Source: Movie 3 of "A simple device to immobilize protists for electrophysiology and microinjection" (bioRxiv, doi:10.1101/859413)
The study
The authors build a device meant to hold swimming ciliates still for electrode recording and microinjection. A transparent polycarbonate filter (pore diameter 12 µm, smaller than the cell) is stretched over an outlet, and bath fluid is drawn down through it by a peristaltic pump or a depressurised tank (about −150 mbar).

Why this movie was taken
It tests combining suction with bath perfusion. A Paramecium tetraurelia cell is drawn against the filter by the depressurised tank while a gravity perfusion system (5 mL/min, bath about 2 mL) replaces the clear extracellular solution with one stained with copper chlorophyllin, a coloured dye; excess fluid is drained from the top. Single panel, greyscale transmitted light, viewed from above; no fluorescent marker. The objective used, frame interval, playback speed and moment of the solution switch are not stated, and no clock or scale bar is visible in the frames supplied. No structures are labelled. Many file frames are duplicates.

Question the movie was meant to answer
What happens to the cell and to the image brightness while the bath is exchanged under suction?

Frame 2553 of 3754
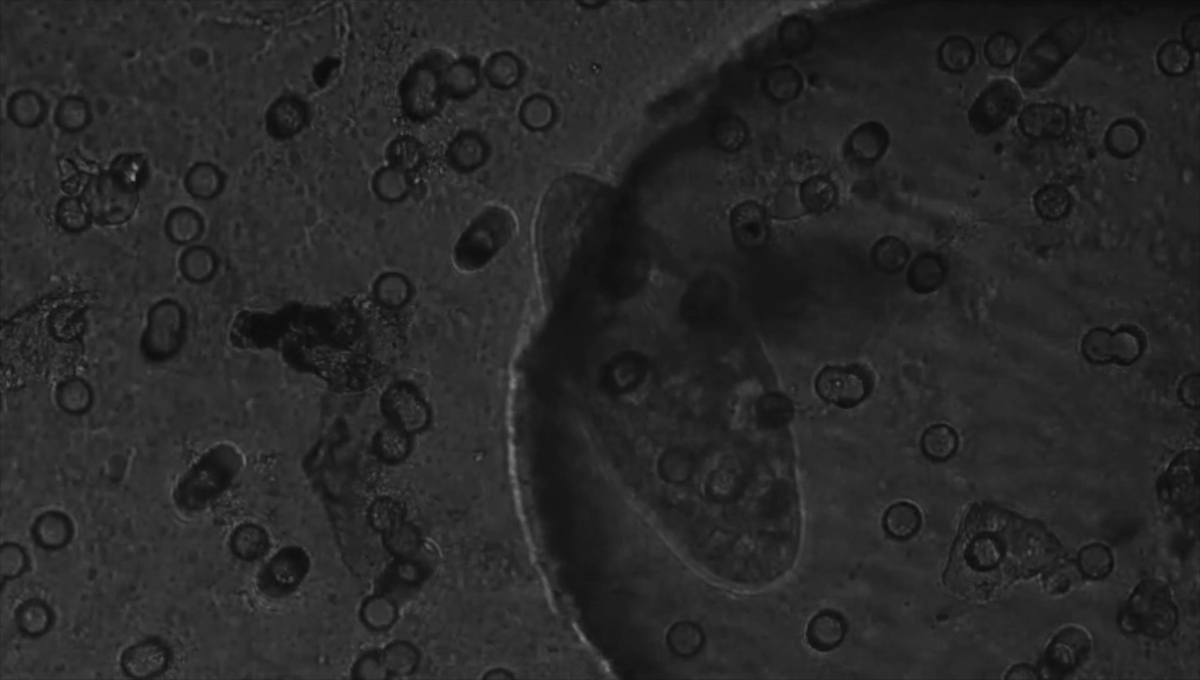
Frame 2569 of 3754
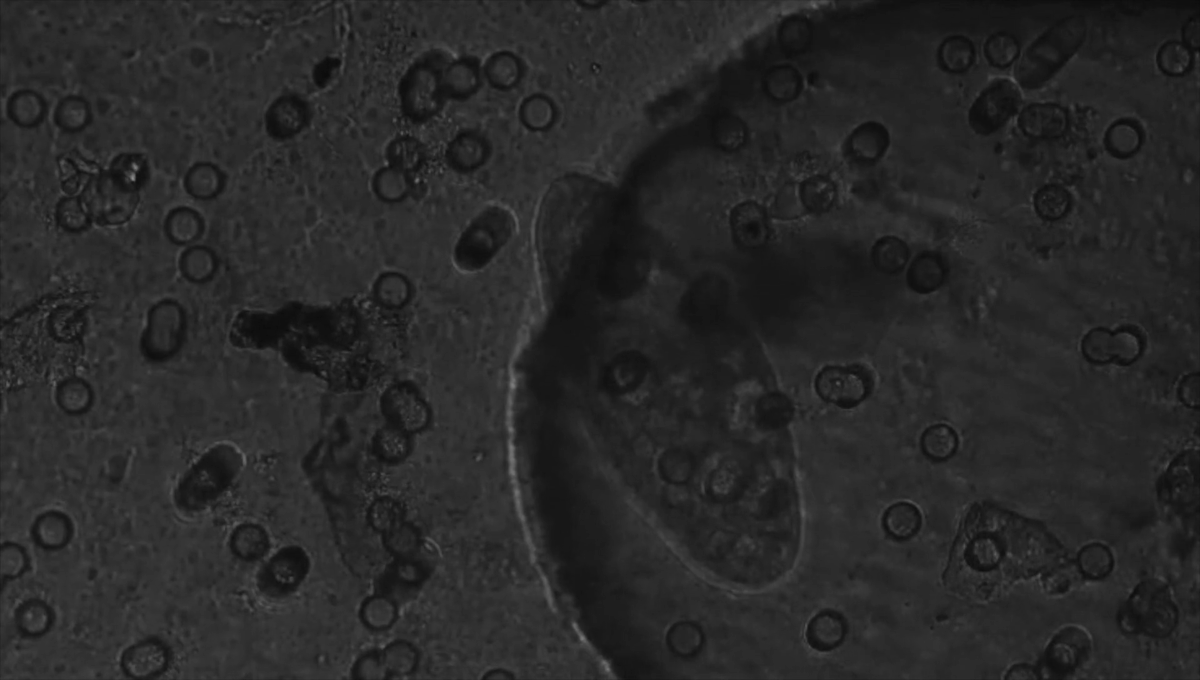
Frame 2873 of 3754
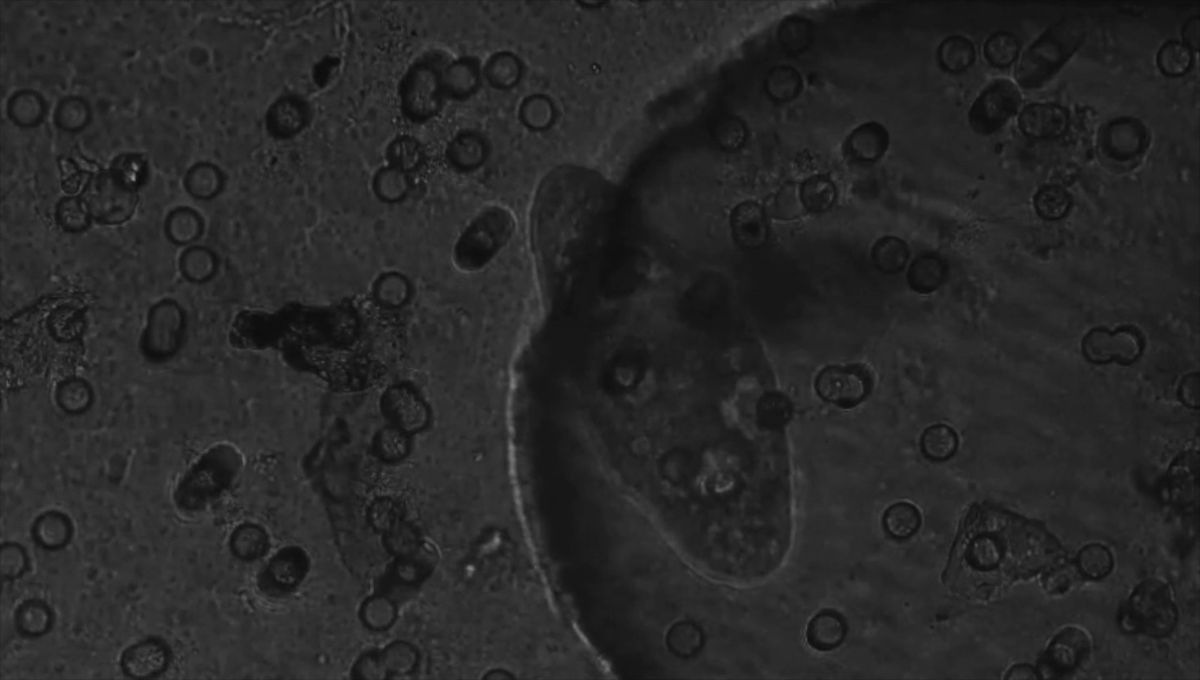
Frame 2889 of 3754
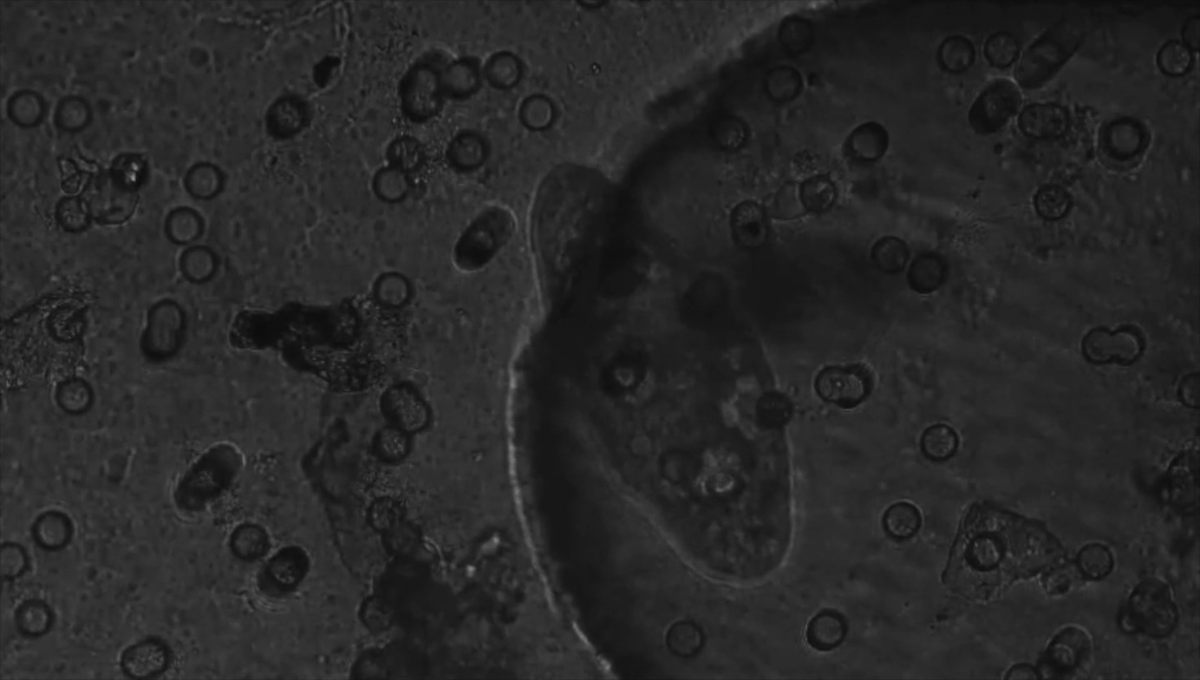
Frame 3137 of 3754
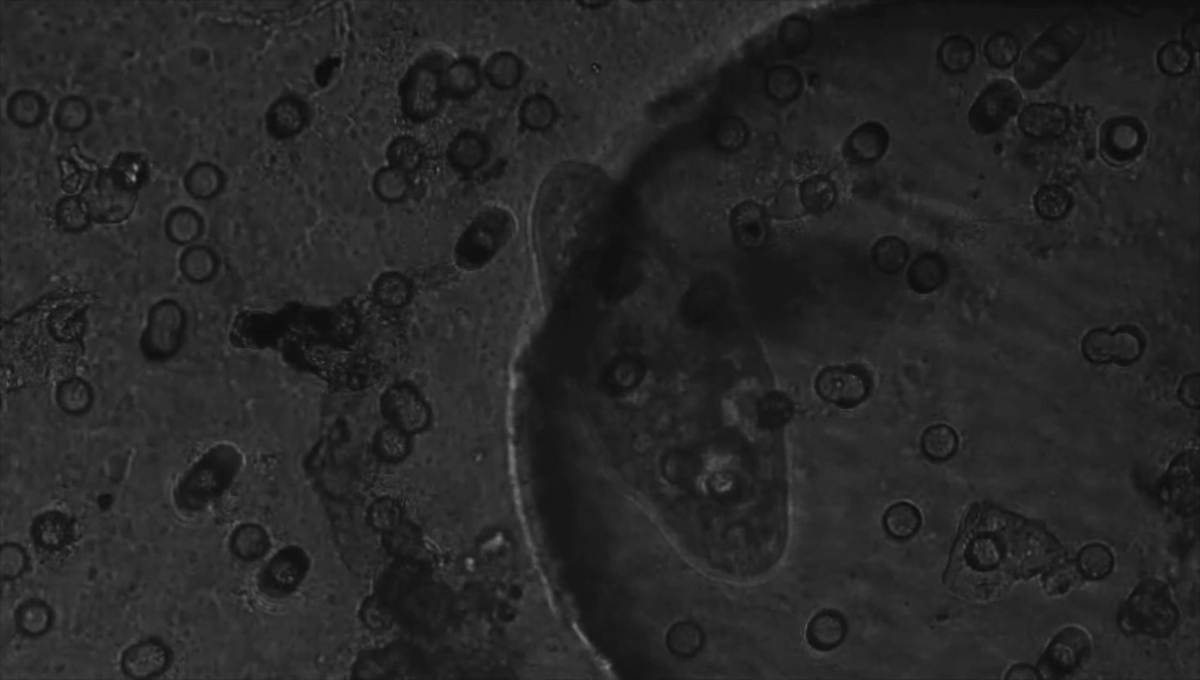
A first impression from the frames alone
A bright refractile cluster builds up over one pore under the held cell and stays there. Seen: a small bright spot appears over this pore by about 2463. It becomes a large folded cluster between about 2569 and 2857, is compact by 2956, and dims by 3449 without leaving the pore. The episode overlaps the probable slide of the cell and the narrowing of its body. A smaller bright patch also borders the rim-side pore from about 2168, and a pale compartment borders the outlet-facing pore, so bright structures sit at several pores under the cell. Inference: suction may dimple or aspirate cortex and cytoplasm at individual pores, which would be a local injury or anchoring site. Alternatives are particles trapped between cell and filter, refractile crystals or vesicles brought there by the slide, discharged trichocyst material, or a focus change.

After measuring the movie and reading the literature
Bright patch grows over one hole beneath Paramecium
In one Paramecium held by suction on a filter, a bright, light-bending patch about 12 to 15 micrometres across builds up inside its outline, over and beside one of at least four filter holes; the patch is real, but its cause could not be tested in this movie.

What cannot be tested comes first. The movie has one focal plane, no label, and no release of suction while the patch is present. It therefore cannot place the material inside the cell, in the hole or between cell and filter. The one mechanism test that could be run, flow toward the hole, did not support suction drawing contents in: flow was outward at onset and then no more inward than at a control place in the tail.

What is seen: in one Paramecium, at 1 of 4 holes followed beneath it, a bright patch grows. Brightness relative to the outlet background rises from about 1.15 at frame 2171 to 1.95 at 2955, then falls to about 1.5. The filter is steady to within 1 px. The bath has stopped darkening by then, so dye and display gain are not the cause. At 30 frames per second, inferred from figure S1C, onset is at about 77 to 80 s and the peak near 100 s.

The first description needs changes. A spot and crescent are visible by 2311-2402, and a faint line is there from the start. The patch is largest, not compact, at 2955-3060. Its brightening peaks 7 to 8 um from the hole's centre. It is the strongest brightening in the cell, 0.55, but earlier windows reach 0.38 to 0.50, and a bright horseshoe beside another hole had reached a similar brightness. A weaker late brightening lies beside the neighbouring hole.

The best-supported reading, short of even odds, is that ordinary refractile contents settle over and beside the hole, with contrast added by its edge. A bright patch lay just above the hole beforehand, and brightness is lost there as it is gained below; that these are the same material is inferred. Against this, the patch keeps growing after the body edge has nearly stopped moving, and its later loss is unexplained.

The other movies do not settle it: 0 of 5 show a build-up, but Movies 1 and 2 hold cells for about 30 s at most and were judged by eye, and Movie 5 is near saturation and has bright cell-free holes.

The paper does not mention the patch, though figure S1B shows it unlabelled. The nearest opened paper, with the same device, does not describe it in the passages found. Crystals in Paramecium are known. One cell and one event: a caution for long holds, not a mechanism.

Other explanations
(a) Suction dimples the cortex or draws cytoplasm toward the hole: 20%. For: fixed position, part of the patch inside the ring, dark-rimmed outline around hole and patch from about 2402, cell narrowing, weaker late brightening beside B. Against: the one test run came out against it: radial flow around A was outward during onset (+1.4 px, 2136 to 2556), then -2.0 px from 2556 to 2976, no more than the tail control (-2.2; B -1.2) (a synthetic 1 px convergence was recovered as -0.41, so the test underestimates); the peak lies 7-8 um off the hole's centre; 3 of 4 holes show no such cluster.
(b) Purely optical change (cell height, tilt, contact): 20%. For: edge line present from frame 1; cell edge and pale compartment change together at about 2465 and 2620. Against: cell-free holes keep stable contrast, which excludes a global focus change but not a local one.
(c) Debris or discharged trichocysts between cell and filter: 12%. For: debris lands elsewhere on the filter. Against: no arrival from outside the outline was seen; by-eye only.
(d) Dye exclusion or display scaling: under 2%. Background is flat (45 to 44) during growth, and the patch reaches twice the background.
(e) Contractile vacuole: about 1%. The trace at A has no sawtooth like the roughly 300-frame one in Movie 5; the automated search missed that known vacuole, so its negative is not used.

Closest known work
Nearest, opened at passages: PMC9946239, same device, filter and species; the passages found do not describe material at holes. Left as new: one observation of a bright patch at one hole in a long hold. PMC11246328 (opened at passages): Paramecium crystals, mostly posterior and carried by streaming; cites crystals in P. tetraurelia; no filter or suction. PMC11018760 (opened at passages): compression trap for Stentor with cortex damage on over-compression; different ciliate, no holes. PMC8017755 (title and opening only): Stentor wounding in a microfluidic guillotine. Searches in open PMC abstracts returned no report of a held ciliate with contents gathering at a hole; this is a limited search.

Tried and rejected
Exchange darkening or display gain: background flat during growth. Frame drift: at most 0.9 px. Global focus change: cell-free holes stable. Hole-specific inward flow: not found; outward at onset. Periodic vacuole search: missed the known vacuole of Movie 5, discarded. First kymographs were blank from credit frames, redone; block correlations in a check were uninformative. Movie 5 brightness near saturation, not used as a repeat. Not run: measurement of holes in Movies 1 and 2, which were judged by eye.

